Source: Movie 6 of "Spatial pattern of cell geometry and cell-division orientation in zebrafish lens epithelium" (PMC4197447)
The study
The authors image the lens epithelium, the single layer of cells covering the front of the lens, in living zebrafish embryos, and study cell-cycle phase, where cells divide and the direction in which they divide.

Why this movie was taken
It is a time-lapse of the anterior region of a wild-type lens from 33 to 45 hours post-fertilization (hpf), in the double transgenic line Tg(h2afv:GFP; EF1α:mCherry-zGem). GFP-tagged histone (green) marks the chromatin of every nucleus, in all cell-cycle phases. mCherry-Geminin (red; orange or yellow where it overlaps green) reports S/G2/M: it is weak in early S, rises through S phase, and is lost after division. Green-only nuclei are read as G1/G0; condensed GFP indicates mitosis. Left lenses were scanned by confocal microscopy along the anterior–posterior axis, at 24°C, every 15 min. Single panel; no clock or scale bar is visible in the frames supplied.

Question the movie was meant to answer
Which cells in this region are cycling or dividing over these hours, and where and in what direction do any divisions occur?

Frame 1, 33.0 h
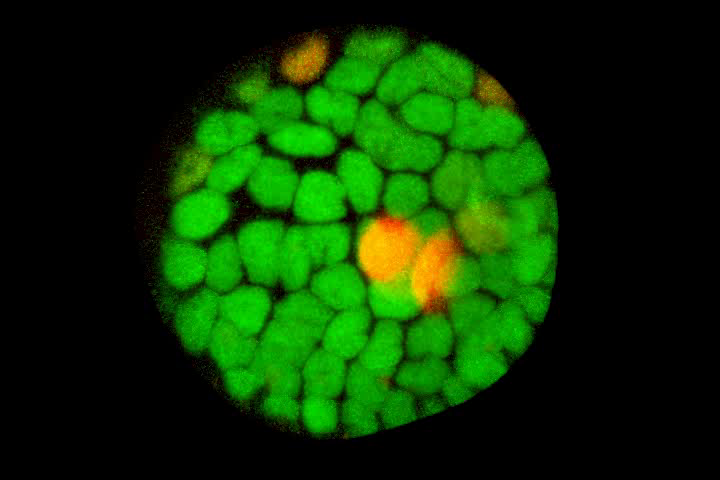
The lens epithelium is a single layer of cells over the front of the lens. It supplies new cells to the fibre mass: cells divide, shift toward the lens equator, leave the cell cycle and elongate into fibres [PMC6215396]. In older vertebrate lenses, division is concentrated in a germinative zone just anterior to the equator, while the central epithelium is mostly quiescent. This movie asks how far that pattern already holds in the embryo. In cycling cells Geminin is destroyed by APC/C from late mitosis through G1, so its reporter accumulates after S-phase entry, while histone GFP shows the chromatin of every cell.

At 33 hpf most of the anterior cells are in G1 or G0, since their closely packed nuclei carry histone without detectable Geminin. Two large, neighbouring nuclei near the centre are very strongly Geminin-positive. They overlap epithelial nuclei, and a companion scan of a 37 hpf lens in the same line shows equally strong Geminin nuclei just beneath the epithelium, inside the fibre mass. They are therefore probably young fibre nuclei at a deeper level rather than cycling epithelial cells, and they do not show that the central epithelium divides. A nearby cell and a few at the margin carry weaker to moderate Geminin, as expected in S/G2. No chromatin is clearly condensed, so no cell is recognisably in mitosis yet.

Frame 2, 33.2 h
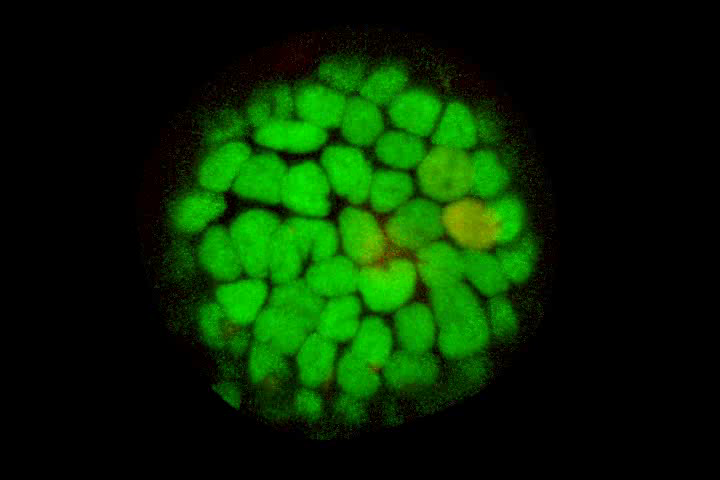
Two lateral cells in the anterior epithelium now read as cycling. The cell noted earlier beside the strong pair carries clearer Geminin throughout its nucleus, and its neighbour shows a fainter signal, so they are probably at different points in S phase. Geminin may be accumulating, but sharper focus could explain much of the gain in 15 minutes.

The two strongly Geminin-positive nuclei are no longer in view, leaving only diffuse Geminin between neighbouring nuclei, one of which is notched where one of them had lain. Much of the outer ring drops out at the same time, its histone signal falling to about a third. On a domed lens both changes follow if the imaged depth became shallower, because the margin and the fibre mass under the centre lie deeper than the central epithelium. This supports fibre nuclei beneath the layer, with the diffuse Geminin as their out-of-focus light. No condensed chromatin or daughter pair is visible, so no division can be scored.

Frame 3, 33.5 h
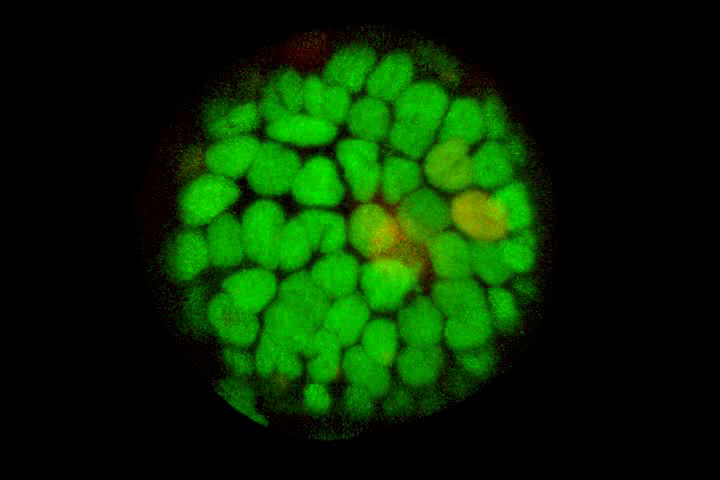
The epithelium stays largely in interphase, and no division can be scored. The two Geminin-positive neighbours toward one side keep a similar signal, as expected for cells partway through S/G2, a span much longer than 15 minutes.

Where the strong pair lay, diffuse Geminin spreads more broadly between and over neighbouring nuclei just as the marginal nuclei come back into view. Both would follow from a slightly deeper view, so the diffuse signal is probably out-of-focus light from Geminin-rich fibre nuclei beneath the layer rather than Geminin released by an epithelial cell.

At the far margin, where a strongly Geminin-positive nucleus lay at 33.0 h, diffuse Geminin is visible with almost no histone. The nucleus may simply lie deeper, or Geminin may have spread into the cytoplasm at mitotic entry while the chromatin is out of view.

Elsewhere, a Geminin-negative, cleft nuclear profile keeps its lobes with smooth, uncondensed chromatin. It is probably overlapping or indented nuclei; a recent division cannot be excluded, but none was seen.

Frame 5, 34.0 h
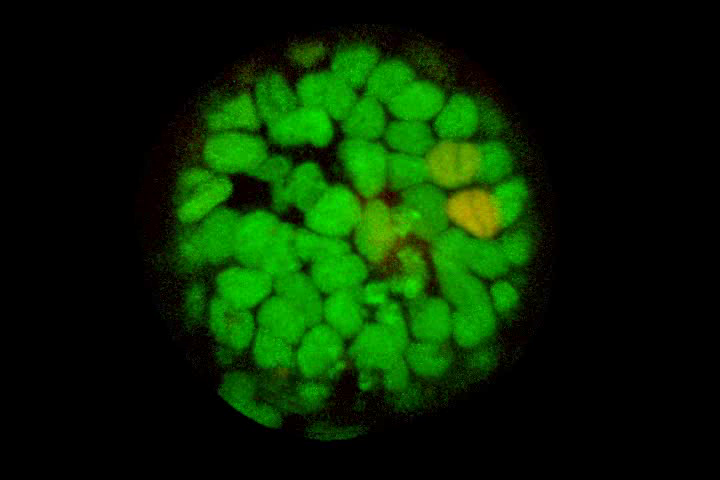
At least two epithelial cells have begun to die. Near the centre, the nucleus that was notched under the strong pair breaks up within one 15-minute interval: at 33.7 h its chromatin is a lumpy ring, and by 34.0 h it is a crescent and several small, bright, uneven histone clumps. Apoptotic fragmentation fits better than mitosis, since there is no Geminin rise before it, no plate and no matched daughters. On the other side of the centre, a smooth, Geminin-negative nucleus shrinks into dim, lobed pieces and the histone-free gap around it more than doubles, so a second cell is probably shrinking away from its neighbours. Small bright bodies also appear between nuclei near the margin closest to the first site, possibly a third death.

At the far margin, a cell is probably completing mitosis. Where diffuse Geminin lay at 33.5 h, a compact histone mass sits at 33.7 h within a wider Geminin-filled area, and at 34.0 h the mass is broader and Geminin coincides with it. Only one mass is in view, so I score neither a division nor an axis.

The two lateral Geminin-positive cells remain in S/G2. One now has a midline groove, but its nucleus stays full-sized and retains Geminin, so the groove is probably a nuclear fold.

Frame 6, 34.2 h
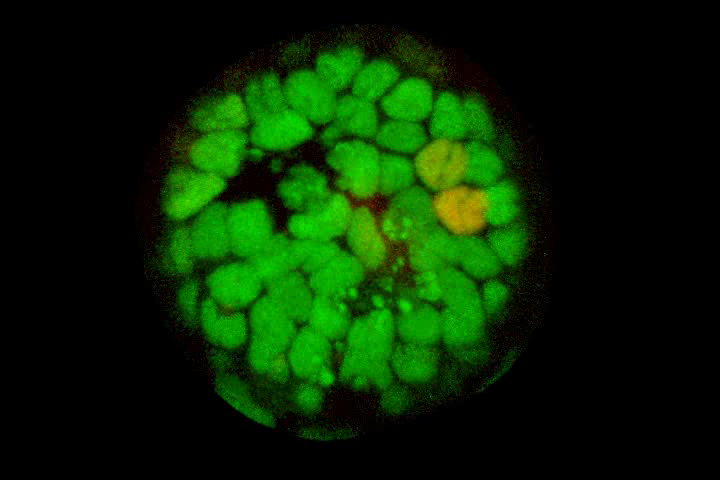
Nuclear breakdown has gone further at two sites, and apoptosis explains both better than division. Near the centre, the crescent and clumps have given way to separate, rounded histone bodies of unequal size scattered among intact nuclei, and a second cluster of bright granules lies against a neighbouring nucleus. Daughter chromatin would instead form two matched masses. Neighbouring epithelial cells may be engulfing the debris, but cell membranes are unlabelled.

Across the centre, the shrinking nucleus is now a rounded, mottled body lying apart from the intact, bilobed nucleus beside it, with small histone bodies nearby. It lacks the Geminin expected in prophase, so it is probably an apoptotic nucleus breaking up. The gap around it is now about three times as wide in area as at 33.7 h, as expected when a dying cell shrinks.

Diffuse Geminin persists near the first site, but it also lies over the fibre mass, so it need not come from the dying cell. At the far margin, the histone mass has lost most of its Geminin, as expected if APC/C is destroying it at mitotic exit; no daughter pair is resolved.

The two lateral cells remain Geminin-positive, still in S/G2.

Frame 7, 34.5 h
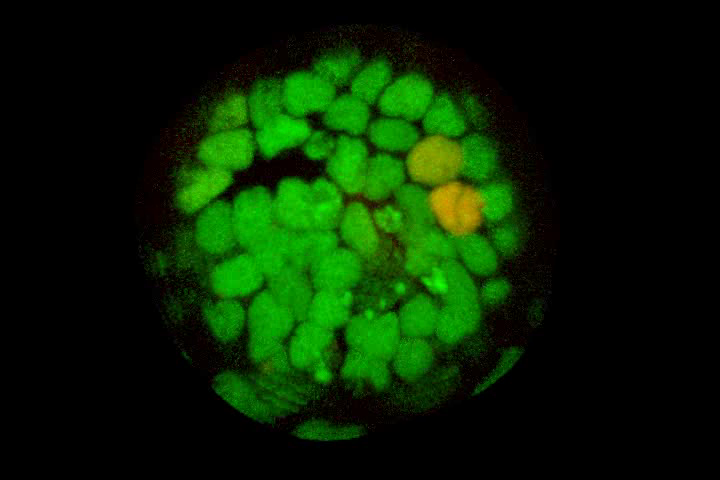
Nuclear debris at both death sites is being rearranged and probably cleared, while the rest of the epithelium stays in interphase. Near the centre, one cluster of histone granules has drawn into a compact rosette beside an intact nucleus, and fewer loose bodies remain below it, as expected if neighbours are engulfing apoptotic fragments, though depth changes could also hide some. The surface epithelium of early zebrafish embryos clears dying cells in this way [PMC13522565]; lens epithelial cells may do the same.

Across the centre, the mottled dying nucleus has become a smaller, granular patch pressed over the intact nucleus beside it. The gap has narrowed as nuclei below moved up, suggesting that cells are closing in, and a small, hollow histone body borders it, probably another fragment of the same cell.

Next to an elongated nucleus, a faint granular patch has been replaced by a bright, angular histone clump. It is small, ragged and without surrounding Geminin, so dying chromatin is likelier than a metaphase plate. Diffuse Geminin thins as the marginal nuclei also dim, so a shallower view explains it without degradation.

Both lateral cells remain in S/G2. The upper nucleus has lost its groove and the lower has gained deeper ones without losing Geminin, which supports reversible folding rather than division.

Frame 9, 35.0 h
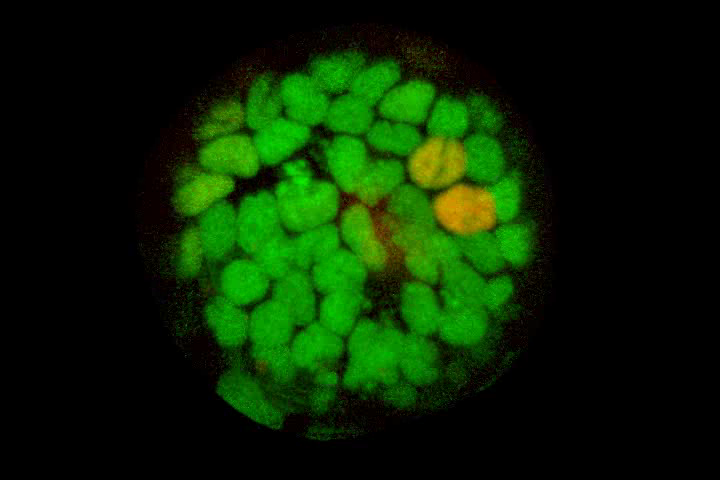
Most epithelial cells remain in interphase while apoptotic debris condenses, shifts or is cleared among them. Beside the central gap, the granular patch left by the second dying nucleus condenses at 34.7 h into a tight group of bright granules over its intact neighbour, then lies at that neighbour's edge and partly in the gap. The neighbour is full-sized and smooth, so the condensing chromatin belonged to the dying cell and may now be inside, or against, the survivor. The gap has shrunk back almost to its size before the death, so neighbours have closed most of it within about 45 minutes.

Near the first site, the angular clump broke into several uneven pieces and then nearly vanished within 30 minutes, without forming a plate or two matched daughters. This favours dying chromatin over mitosis. The rosette and most loose bodies have also gone, through clearance or a change of depth.

Diffuse Geminin strengthens again as marginal nuclei come back into view, which again places its source below the epithelium, probably in fibre nuclei.

Both lateral cells remain in S/G2. The upper nucleus is grooved again and the lower smoother, consistent with reversible folding. I score no division.

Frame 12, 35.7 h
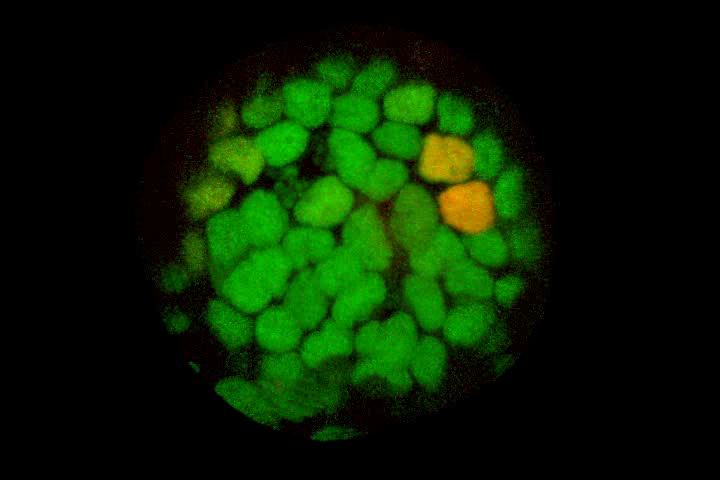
The remains of the second dead cell, beside the central gap, are probably being digested. The bright granules at the neighbouring nucleus's edge loosened into a cluster of small, hollow histone bodies, then dimmed and came away from that nucleus over about 45 minutes. Gradual fading in place, while adjacent nuclei stay sharp, fits breakdown of engulfed chromatin better than a focus shift alone, though which cell holds it cannot be seen. The nucleus it touched stays smooth and intact.

Both lateral cells remain in S/G2. The upper nucleus has lost its groove again, and its Geminin relative to histone has risen about fourfold since 33.2 h, as expected if it is progressing through S phase. A marginal nucleus near it and the one beside the debris show a slight Geminin tint. In the latter the ratio has risen from background to several times that level since 34 h, so it is probably entering S phase.

Diffuse Geminin has narrowed again to a strand, as marginal nuclei dim too; the nucleus next to it is separately gaining weak Geminin within its own outline. No chromatin condenses, so I score no division.

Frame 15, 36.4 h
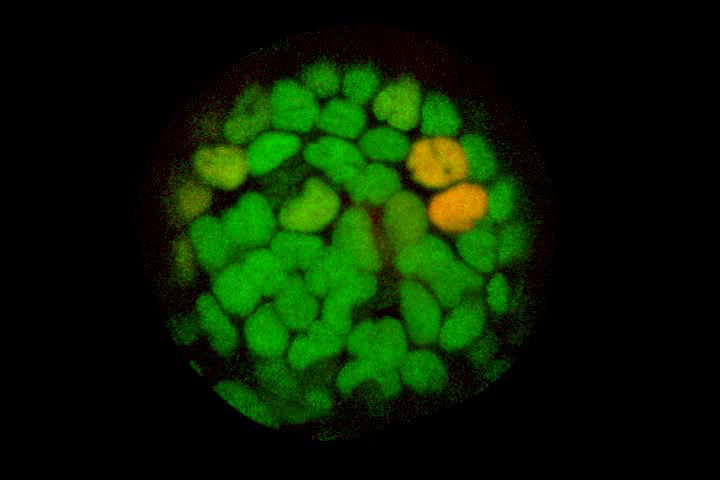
The epithelium is closing over the site of the second death. The hollow histone bodies beside the central gap lose their outlines and merge into a faint, even haze, while a neighbouring nucleus on the marginal side swings across and narrows the gap. This fits continued digestion of the debris, although the haze is nearly nucleus-sized and could be a separate, superficial nucleus overlying the gap. The nucleus that touched the debris becomes bean-shaped, its concave side facing the haze, probably moulded by whatever lies there.

That nucleus and the marginal one near the upper lateral cell have gained Geminin: relative to histone it rises by about three quarters and a half respectively since 35.7 h, which strengthens the early S-phase reading. The marginal one is newly notched, but without condensation.

Both lateral cells remain in S/G2. The upper nucleus is grooved again and shows small spots lacking both histone and Geminin, probably nucleoli or folds. Early prophase is possible, but its chromatin forms no distinct threads. The Geminin strand persists, and I score no division.

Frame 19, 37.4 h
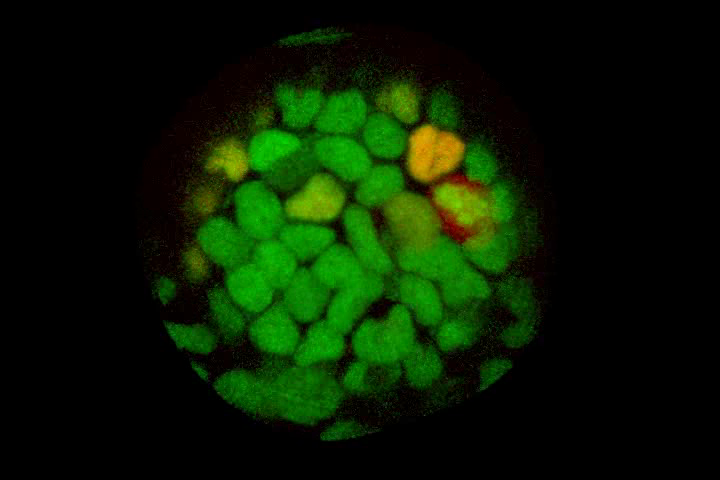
The lower lateral cell has entered mitosis, the clearest entry so far. Until 36.9 h its nucleus was smooth and filled with Geminin, so it was probably in late G2. By 37.2 h the nuclear envelope had broken down: Geminin spilled into the cytoplasm and now surrounds a brighter, uneven histone mass. Mitotic entry therefore fell within one 15-minute interval. Persisting Geminin and a single chromatin mass suggest prometaphase, before APC/C destroys Geminin at anaphase. Chromosomes have not formed a clear plate, so I cannot yet score a division axis. The cell lies between centre and margin.

Its upper neighbour remains in S/G2 with a deeper groove but no condensation, so the two are not tightly synchronous. The bean-shaped nucleus gains Geminin steadily, supporting S-phase progression.

The haze beside it has become a smooth, dim, nucleus-sized body. It brightens while the marginal nuclei, which lie deeper, fade, so it probably lies at or above the level of the epithelium. It could be the dead cell's remnant inside a neighbour or a superficial nucleus; histone alone cannot tell them apart.

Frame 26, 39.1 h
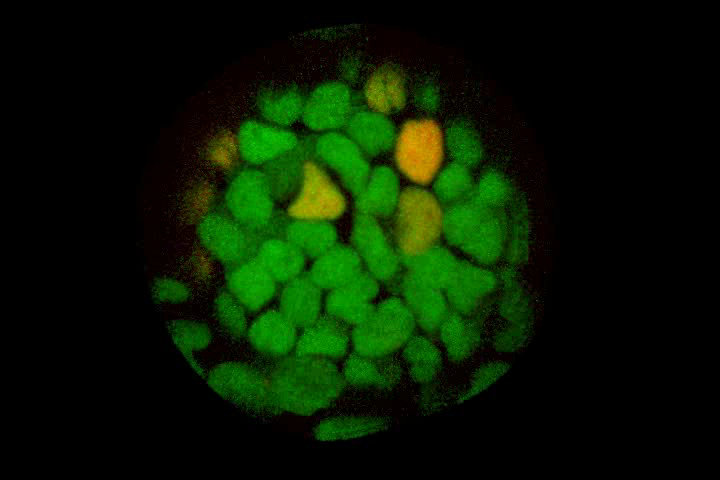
The lower lateral cell completes the first division that can be scored in this movie. By 37.7 h two matched histone masses have separated in anaphase, along an axis roughly parallel to the margin of the imaged cap, about 80° from the centre-to-margin line, so both daughters stay at a similar distance from the centre. By 37.9 h their chromatin has begun to decondense, giving about half an hour from prometaphase to reforming nuclei.

Geminin still surrounds the anaphase chromosomes, and weak signal then tints both daughter nuclei before fading over about the next 45 minutes. APC/C probably destroys it progressively, and the reforming nuclei import the remainder. The lower daughter now merges with an adjacent nucleus in projection.

The upper neighbour remains strongly Geminin-positive and has smoothed and elongated without condensing, consistent with late S or G2. The formerly bean-shaped nucleus, now triangular, keeps gaining Geminin, supporting S-phase progression. A nucleus between the division and the centre has also gained Geminin steadily within its own outline since about 35 h, so it too is in S phase.

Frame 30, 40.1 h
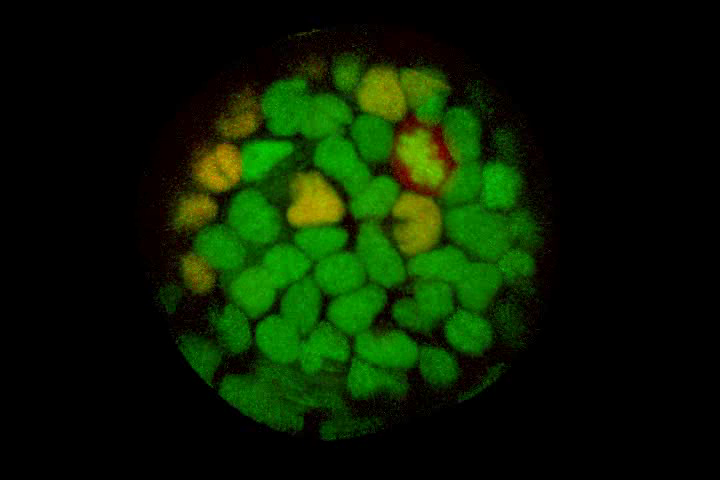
The upper lateral cell has entered mitosis, roughly two and a half hours after its lower neighbour. At 39.6 h its nucleus still held strong Geminin and was indented at both ends. By 39.9 h Geminin had leaked into the cytoplasm around a still fairly smooth histone mass, so the envelope became permeable within one interval. By 40.1 h the chromatin is brighter, narrower and jagged, as expected for prometaphase, while persisting cytoplasmic Geminin suggests APC/C has not yet cleared it. The mass is elongated roughly parallel to the lens margin, but it is not a clear plate, so I score no division axis.

The triangular nucleus near the centre gains Geminin and broadens, continuing through S/G2. The nucleus beside the mitotic cell develops a deep cleft without condensing or losing Geminin, so it is probably folded. Several Geminin-positive nuclei along one lateral margin become clearer; because their histone also sharpens, a depth shift probably contributes, but they show that cycling cells are clustered there.

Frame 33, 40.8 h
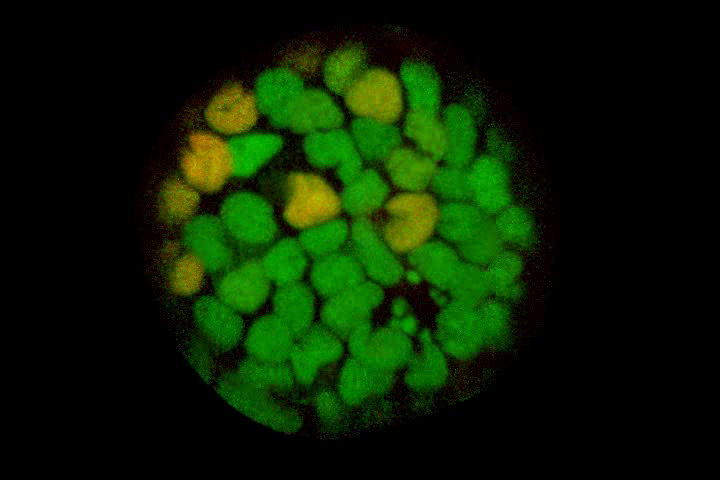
The upper lateral cell completes the second scored division. By 40.6 h it is in anaphase, with two histone masses separating close to the centre-to-margin line, about 10° from it, so one daughter lies nearer the centre. The first division ran parallel to the margin, so these two neighbours share no axis. The elongated mass at 40.1 h was therefore probably a forming metaphase plate, seen roughly edge-on. Anaphase came about 45 minutes after the envelope became permeable. By 40.8 h both daughter nuclei are smoother and tinted with Geminin, while cytoplasmic Geminin is nearly gone, consistent with partial destruction and nuclear re-import of the remainder.

Within about one nuclear diameter of the first death site near the centre, another cell probably undergoes apoptosis, some six hours later. A notched, Geminin-negative nucleus breaks up by 40.3 h, first into irregular pieces, then into unequal rounded histone bodies. A wide gap opens around them, probably from shrinkage; neighbours have not yet closed it.

The triangular and cleft nuclei keep Geminin, still in S/G2.

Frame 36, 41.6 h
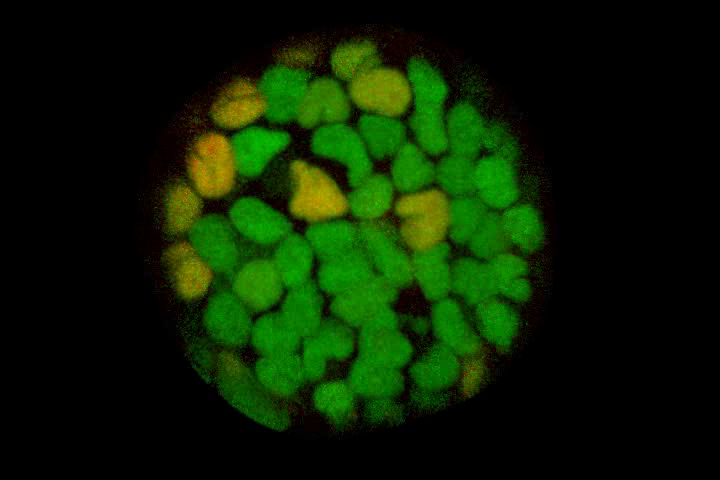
The epithelium is clearing the later dying cell and closing over its place. The rounded histone bodies become fewer and hollow, then dim within about 45 minutes until only two faint bodies remain, while nuclei on the marginal side slide inward and the gap shrinks by about a third. Digestion by engulfing neighbours is likely, as at the earlier sites, though some fragments could have left the imaged depth. Small bodies that appear briefly nearer the margin at 41.1 h could be displaced debris, but they do not persist.

Both daughters of the second division lose their Geminin tint over the same period, falling close to the level of neighbouring Geminin-negative nuclei, so they have probably entered G1 with APC/C still active. This repeats the timing after the first division.

The triangular and cleft nuclei remain in S/G2; the cleft shallows, then deepens again without condensation, supporting reversible folding. A notched marginal nucleus beside the Geminin-positive one gains Geminin, probably in early S phase. The lateral marginal cluster stays Geminin-positive and uncondensed, so I score no new division.

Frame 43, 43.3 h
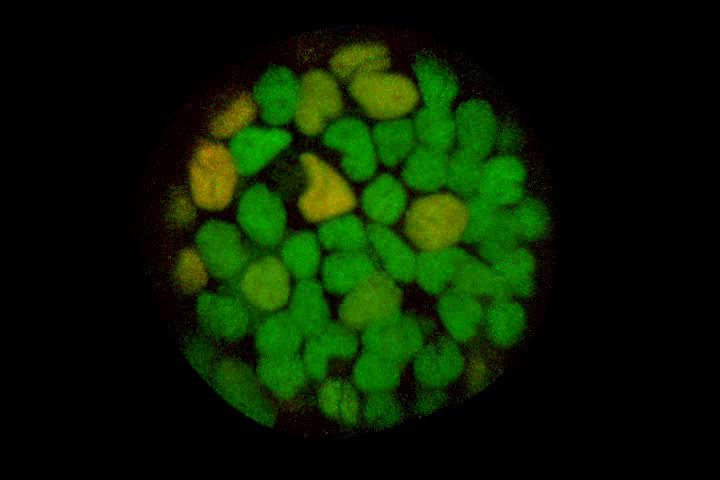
More cells in this region are entering S phase, while none divides. Since 41.6 h Geminin relative to histone has roughly doubled, or nearly so, in three nuclei that had carried only a faint tint: the notched marginal one, a round one between the centre and the lateral cluster, and a broad one bordering the later death site. Their histone stays almost constant and a neighbouring Geminin-negative nucleus keeps a flat ratio, so this is real accumulation rather than a focus gain.

The cleft nucleus gradually opens its fold and becomes large and round, still Geminin-positive with even chromatin. This supports reversible folding and fits growth through late S or G2; mitosis may follow, but prophase condensation is absent. The triangular nucleus also stays in S/G2, its Geminin no longer rising, and curves again around the dim body, supporting local moulding.

At the later death site, faint hollow bodies persist until about 42.1 h and then fade. The pocket narrows further to 42.3 h but does not close. The lateral marginal cluster stays cycling, but its outer nuclei dim in both markers, probably through depth.

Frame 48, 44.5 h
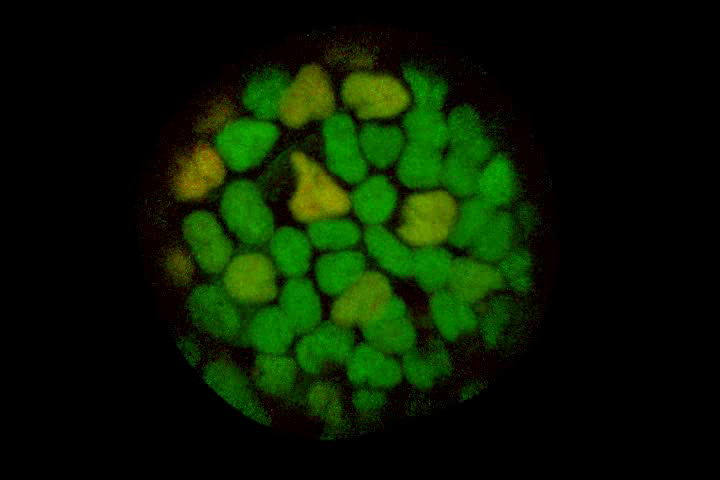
Several cells advance through S phase, but none divides. Geminin keeps rising relative to histone in the round nucleus between the centre and the lateral cluster and in the broad one bordering the later death site. On the far side of that site, another nucleus gains a faint tint, possibly early S phase. The pocket there widens again without clear histone debris, so chromatin clearance has outpaced closure.

The formerly cleft nucleus, rounded at 43.3 h, becomes angular, notched and slightly mottled. A lateral Geminin-positive nucleus also folds into lobes. Neither releases Geminin or condenses, so refolding in late S or G2 is likelier than mitosis, although very early prophase is possible in the mottled one. The triangular nucleus stays in S/G2. In the strongly Geminin-positive nuclei the signal no longer rises and drifts slightly down, which could be reporter bleaching or balanced turnover.

The dim body beside the triangular nucleus fades to a faint, thin outline. A remnant of the dead cell being cleared would fade like this; a superficial nucleus passing out of the imaged depth is also possible.

